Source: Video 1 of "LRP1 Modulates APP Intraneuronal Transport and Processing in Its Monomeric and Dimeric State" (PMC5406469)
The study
The authors examine how the amyloid precursor protein (APP), as single molecules or as pairs (dimers), is transported and cut in cells, and whether the receptor LRP1 influences this. They use live imaging of cultured mouse neurons and biochemistry.

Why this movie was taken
It belongs to the comparison of single and paired APP. Primary cortical neurons from mouse embryos, about 6 days in culture, were transfected with APP-F1-GFP, APP fused to an FKBP domain and GFP, and imaged 18-20 h later at 37°C. The FKBP domain lets an added drug (AP20187) force APP into pairs; ethanol is the control. The file does not say which treatment, if any, this cell had. Single panel, one fluorescence channel, apparently shown inverted, so dark means more GFP signal. The methods give one image every 200 ms for 30 s, which roughly fits the 148 frames; no clock or scale bar is visible in the frames supplied.

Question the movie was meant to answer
How does the GFP-labelled APP behave in the neuron over time: does it move, and if so where, in which direction and how fast?

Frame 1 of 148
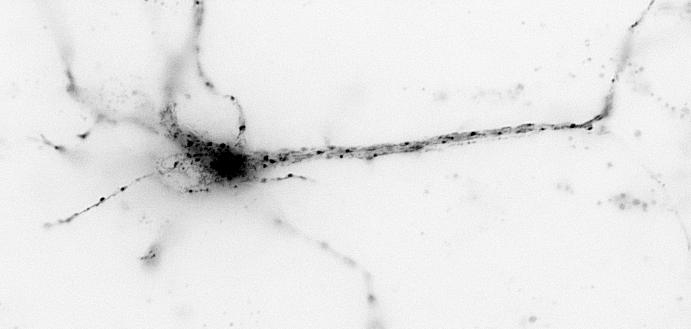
This is a young cortical neuron making APP-F1-GFP, a single-pass membrane protein, so the GFP follows APP only where membranes carry it. In neurons generally, APP is made in the ER, matures in the Golgi and leaves in carriers that kinesin pulls along microtubules toward the tips of the processes. APP retrieved from the surface enters endosomes, many of which dynein hauls back toward the cell body. The route matters because the secretases that cut APP work in different compartments. The experiment asks whether forcing APP into pairs alters this traffic, though this cell's treatment is unknown.

At this moment the neuron holds its largest APP pool in a dense mass within the cell body, probably Golgi and crowded neighbouring vesicles, though overexpression and the cell's thickness there would add to it. Around it lie separate large puncta, probably endosomes or lysosomes, in a fine granular background that could be ER and small vesicles. APP has already spread far out: puncta and streaks line the long, thick process, probably a major dendrite, and sit like beads along thinner neurites, any of which might be the axon. One frame cannot separate moving carriers from parked organelles; the next 30 seconds can, since fast transport covers about a micrometre per second or more.

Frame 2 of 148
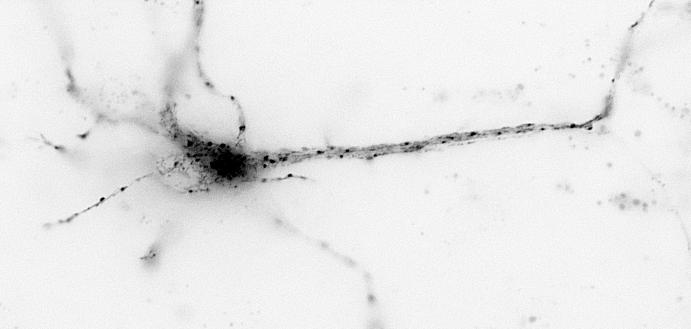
Over roughly 200 ms, APP's distribution in the neuron barely changes. The dense cell-body pool, the large puncta around it, the cluster at the base of the thick process and the beads along the thin neurites all keep their places. This does not yet show that these compartments are parked: a carrier moving at 1 µm/s would advance only about 0.2 µm in this time, too little to distinguish from jitter here.

The finest granules, in the thin part of the cell body beside the dense pool, do look slightly rearranged while the larger puncta next to them hold still. That would fit small APP vesicles or ER tubules shifting more readily than large endosomes or lysosomes, which are often slowed by crowding and tethering. But one interval cannot separate such motion from image noise, and no carrier shows a clear direction yet.

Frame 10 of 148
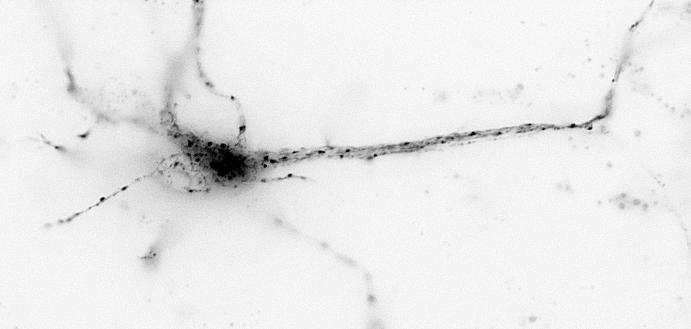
Over about 1.6 s the neuron's APP separates into a steady set of large compartments and a restless set of small ones, and the first small carriers show a direction. The dense cell-body pool, the large puncta around it and the main beads on the looping and thin neurites hold their places. A carrier at 1 µm/s would have gone roughly 1.6 µm, so these organelles are paused or tethered for the moment.

Past the bend of the thick process, a small streak moves toward the tip and passes a fixed punctum, covering about a seventh of a cell-body length in the last second. In the looping neurite, another small carrier leaves a fixed bead and also heads away from the cell body. If the cell body is 15-20 µm long, these speeds are about 1.5-3 µm/s, too fast and too directed for drift, so motors, probably kinesins, are pulling them.

The fine meshwork keeps rearranging, both in the pale part of the cell body and at the base of the upper neurite. It would suit small vesicles and tubules, or ER being remodelled, but GFP alone cannot tell these apart. The first part of the thick process is too crowded to follow singly.

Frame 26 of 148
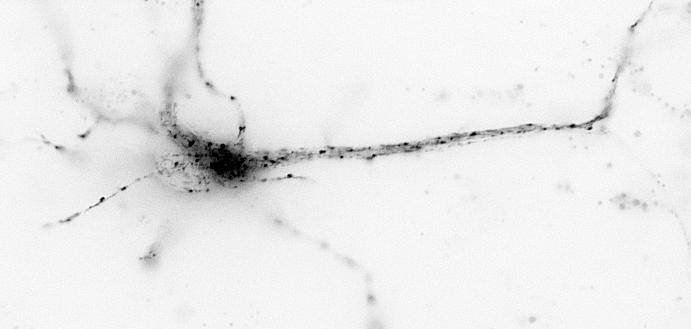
Over the next 3.2 s or so, small APP carriers travel outward while the large compartments mostly stay put. Past the bend of the thick process, one streak moves tipward at about 15% of a cell-body length per second, roughly 2-3 µm/s for a 15-20 µm cell body, until it reaches a fixed punctum there. In the short neurite beneath the thick process, another moves away from the cell body at about half that speed and reaches the fixed bead. Outward travel suits kinesin carrying APP from the cell body, and both carriers end their visible run at a stationary compartment.

At the base of the looping neurite, a dense, tapering streak grows from the lowest bead toward the cell body by about the middle of the interval and persists. It stays joined to the bead throughout, so it is more probably a tubule drawn out of that compartment than a separate carrier arriving. In the first part of the thick process, one punctum shifts slightly outward among its fixed neighbours, so not every large compartment is fully anchored.

The pale rounded region is probably the nucleus, with the restless fine APP membranes lying over and around it, rather than simply a thin part of the cell body.

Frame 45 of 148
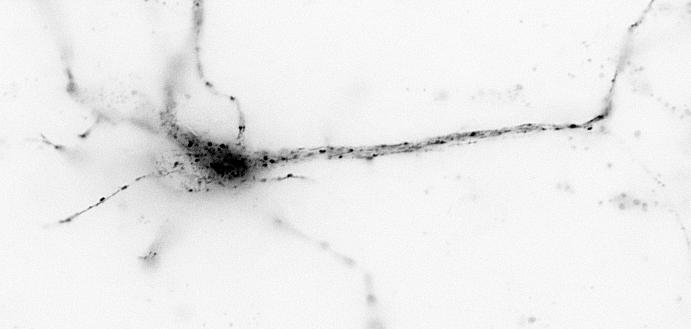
APP traffic now runs in both directions. In the left neurite, a small carrier leaves the side of the outer large bead, passes the inner bead and heads for the cell body, covering more than a third of a cell-body length in about 3 s. In the far part of the thick process, a streak runs the other way, toward the tip, at a similar speed. For a cell body of 15-20 µm both move at about 2-2.5 µm/s, which suits fast transport on microtubules. In the looping neurite a longer, fainter APP membrane also drifts outward, somewhat more slowly. Dynein is the likely motor for the inward carrier if this neurite's microtubules point outward, but a dendrite's mixed tracks would allow a kinesin too.

The large compartments near the cell body and the main beads keep their places after nearly 4 s more, so moving carriers pass parked ones in the same narrow shaft.

At the base of the looping neurite, the dense streak shortens and thins, and becomes more broken toward the cell body, while its upper part stays joined to the fixed bead. So the tubule has probably partly retracted or shed its end rather than left as a whole.

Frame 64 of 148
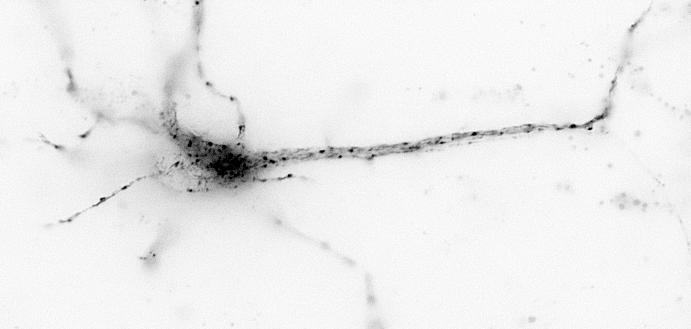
APP is carried outward from the cell body in several neurites at once. In the left neurite, a small elongated carrier moves away from the cell body, passes the inner large bead and reaches the outer one, at about 13% of a cell-body length per second, roughly 2-2.5 µm/s. Another moves outward along the short neurite beneath the thick process until it nears the fixed bead there, and the faint long membrane in the looping neurite keeps going outward more slowly. The left neurite, where an inward carrier passed just before, therefore supports traffic both ways.

At the edge of the probable nucleus, a straight, thin tubule appears beside a large fixed punctum in the last half second and points toward the base of the left neurite. Motors are probably drawing it out along a microtubule.

At the base of the looping neurite, the membrane below the lowest bead stays attached, lengthens again into a thin streak toward the cell body, then ends shorter. This site is repeatedly active. The main puncta around the dense pool have still not travelled. The pool looks slightly paler and more mottled, mostly because bleaching relieves its saturated display, so this gives no evidence of APP leaving.

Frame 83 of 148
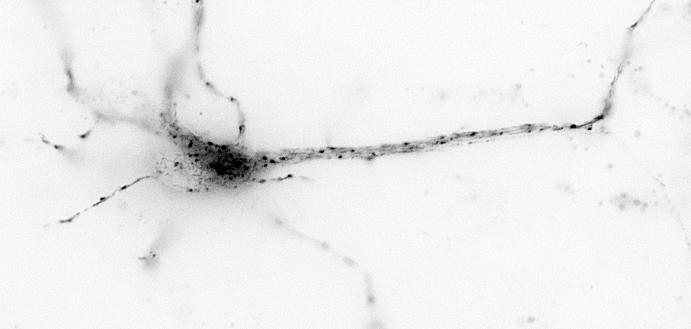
An APP tubule leaves the cell body and enters the left neurite. The thin strand beside the fixed punctum at the nuclear edge comes away from it within the first second, slides to the base of the neurite and continues into it, covering about a third of a cell-body length in roughly 3 s. It then slows and lingers as an elongated membrane short of the inner large bead. The punctum itself stays, so this is probably a carrier drawn from, or past, a parked compartment and pulled outward by kinesin. Past the bend of the thick process, another carrier moves steadily toward the tip at a similar speed, about 2 µm/s for a 15-20 µm cell body. A slower carrier in the left neurite moves inward from the outer bead.

The large APP compartments near the cell body have now stayed put for about 16 s, long enough for a 1 µm/s carrier to cover some 16 µm, so most are probably anchored or stalled.

At the base of the looping neurite, thin paired strands reach from the fixed bead to the cell body, then shorten by the end. That repeat fits tubules being pulled from an endosome along more than one track. The dense pool keeps fading slowly, as bleaching would make it do.

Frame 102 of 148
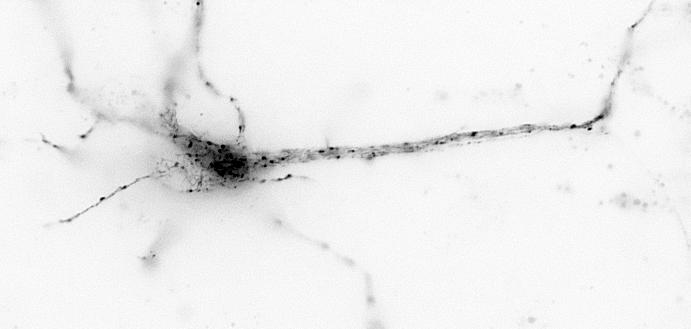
APP carriers keep moving outward while the large compartments near the cell body stay fixed, now for about 20 s. In the short neurite beneath the thick process, a compact streak runs from near the cell body to the fixed bead in about 2 s. In the left neurite, one carrier heads for the tip from the outer bead while another comes inward to that bead. Well along the thick process, a carrier moves outward at about 15% of a cell-body length per second. There a denser punctum that had been nearly still also begins to creep outward at roughly a quarter of that speed. Slow, steady creep would fit a large organelle pulled by few or opposing motors, so 'stalled' applies best near the cell body.

Over the probable nucleus, short grains give way to longer, partly branched strands by about the middle of the interval, and these keep changing shape. Motors pulling tubules along microtubules would explain this, as would remodelling of APP-filled ER.

Below the fixed bead in the looping neurite, a single thin strand reaches the cell body for much of the interval, then breaks into small puncta in the last second. That looks like a tubule dividing into vesicles, although separate grains coming into focus could look similar.

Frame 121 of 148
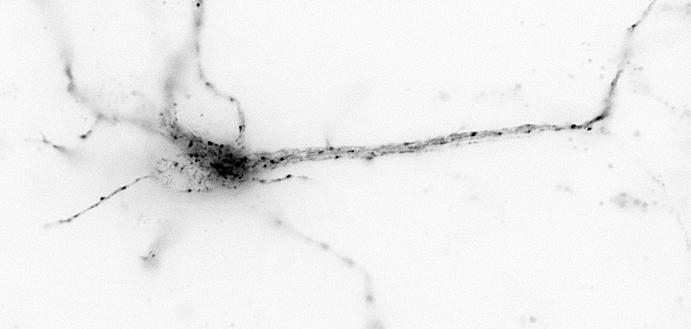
Two APP carriers travelling in opposite directions meet far from the cell body. Past the bend of the thick process, one comes inward from the tip side and another outward from the bend, each at about a tenth of a cell-body length per second. They converge on a fixed punctum in the shaft. The dense elongated streak that stands out there by the end is therefore these carriers overlapping the parked compartment, not one tubule arriving. Whether their membranes touch or fuse cannot be seen.

The left neurite also carries traffic both ways. A carrier moves inward from beside the outer bead past the inner one, and another then moves outward over the same stretch. In the short neurite beneath the thick process, a carrier returns toward the cell body. Farther along the thick process, the slow punctum goes on creeping outward until it fades among its neighbours.

At the edge of the probable nucleus, a dense strand links the base of the left neurite with the large fixed punctum for much of the interval, then thins and shortens. Below the fixed bead in the looping neurite, the small puncta left by the broken strand stay in place. The large compartments near the cell body remain fixed after about 24 s.

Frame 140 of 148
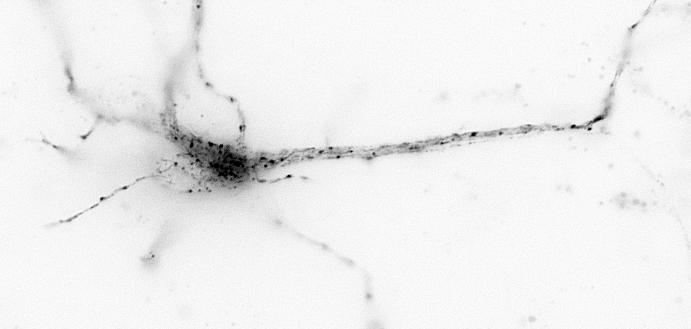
APP leaves the meeting point past the thick process's bend, and at least part of it goes outward. The dense streak thins within about a second, then a fainter carrier moves from the fixed punctum toward the tip at about 14% of a cell-body length per second, roughly 2-2.7 µm/s for a 15-20 µm cell body. The punctum and the dense cluster at the bend remain.

In the left neurite, an inward carrier stops beside the inner large bead for about a second, then APP continues from there to the cell body at full speed. Probably this is one carrier pausing at a parked compartment and resuming, although it could have swapped membrane with the bead. Near the end another small carrier goes outward along the same stretch.

Below the fixed bead in the looping neurite, APP stays in short pieces and grains and no long strand clearly re-forms, so tubule activity there appears quieter. In the short neurite beneath the thick process, a fine thread forms between its innermost swelling and the cell body.

The large compartments near the cell body have held for about 28 s. The dense pool is still fading slowly, as bleaching would explain, so it says nothing about net export.

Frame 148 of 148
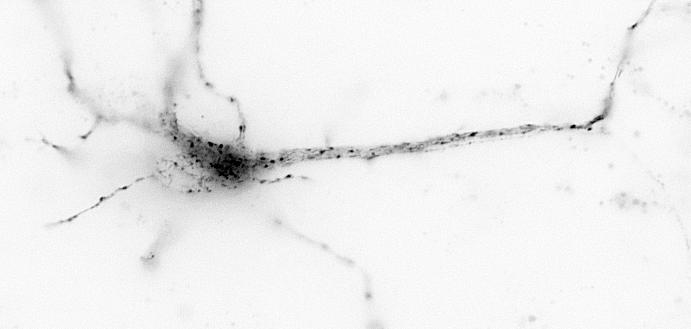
APP keeps moving in small, elongated membranes to the end of the recording, while its large compartments near the cell body stay where they began. In the short thin neurite beneath the thick process, an APP thread runs back to the cell body at first, then its inner end disappears within about a second, leaving a short segment beside the swelling. A tubule retracting outward could explain this, as could APP passing into the cell body or out of focus.

Past the bend of the thick process, a small streak comes inward from the tip side at about a tenth of a cell-body length per second and reaches another fixed punctum. So both directions of traffic continue there.

Over about 30 s, this neuron shows anchored or stalled large APP organelles alongside small carriers that run both outward and inward, mostly at about 1.5-3 µm/s if the cell body is 15-20 µm long. That matches fast transport of GFP-tagged APP in other cortical neurons (PMC3889811). Which direction carries more APP was not settled, and one cell of unknown treatment cannot reveal an effect of APP pairing.

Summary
This neuron makes APP-F1-GFP, a membrane protein that moves only with its membranes. Over about 30 s, at 200 ms per frame, APP occupied two populations. Large compartments near the cell body and most beads on thin neurites stayed within about 3% of a cell-body length of where they began, so they are probably anchored or stalled. Small, often elongated carriers ran past them along the neurites, outward and inward, at a steady pace.

A tubule beside a fixed punctum at the nuclear edge came away and entered the left neurite (frames 62–78). Past the thick process's bend, an inward and an outward carrier met at a fixed punctum near 24 s, and a fainter carrier then left outward. Below the looping neurite's lowest bead, tubules stayed attached, lengthened and shortened, then broke into puncta near 20 s.

The dense pool ends paler and more mottled. It was saturated at first, and signal away from the cell fades too, so bleaching explains this without APP export.

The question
Mostly answered for this cell. APP does move. In the left neurite carriers ran inward (frames 30–46, 104–113, 127–139) and outward (54–63, 64–78, 92–101). Past the thick process's bend they ran mostly outward (5–20, 27–38, 66–80, 125–138), with some inward (104–120, 140–146). The short lower neurite also carried both.

Most fast carriers covered about 9–15% of a cell-body length per second. There is no scale bar; if the cell body is 15–20 µm long, this is about 1.5–3 µm/s. In other cortical neurons APP-EGFP moves at about 1–9 µm/s outward and 1–5 µm/s inward, with an outward bias (PMC3889811). A few carriers were slower, and one dense punctum in the thick process crept outward at about a quarter of the fast speed (frames 88–118).

Net flux was not measured: the first part of the thick process is crowded, and which neurite is the axon is unknown. With one cell of unknown treatment, the effect of pairing APP cannot be judged.

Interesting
1. Moving carriers often end, pause or meet at parked compartments: at a punctum past the bend (frames 104–138) and at the left neurite's inner bead (121–126). Parked organelles may be exchange points where APP changes carriers, or simply obstacles. High confidence in the encounters, low in exchange. Test: photoactivate APP in one bead and see whether passing carriers pick it up, with Rab5 and Rab11 co-imaged.

2. The cluster at the thick process's bend keeps its signal while the process before it loses about 15% to fading. APP may be accumulating there because bends slow carriers, or focus may be shifting. Low confidence. Test: label microtubules, correct for bleaching and focus, and measure pausing at many bends and on patterned substrates.

3. Tubules below the looping neurite's fixed bead lengthen, shorten and then break into puncta (frames 12–103). A stalled endosome may be sorting APP into vesicles. Moderate confidence in the activity, low in its cause. Test: co-image VPS35 and block kinesin or dynein.

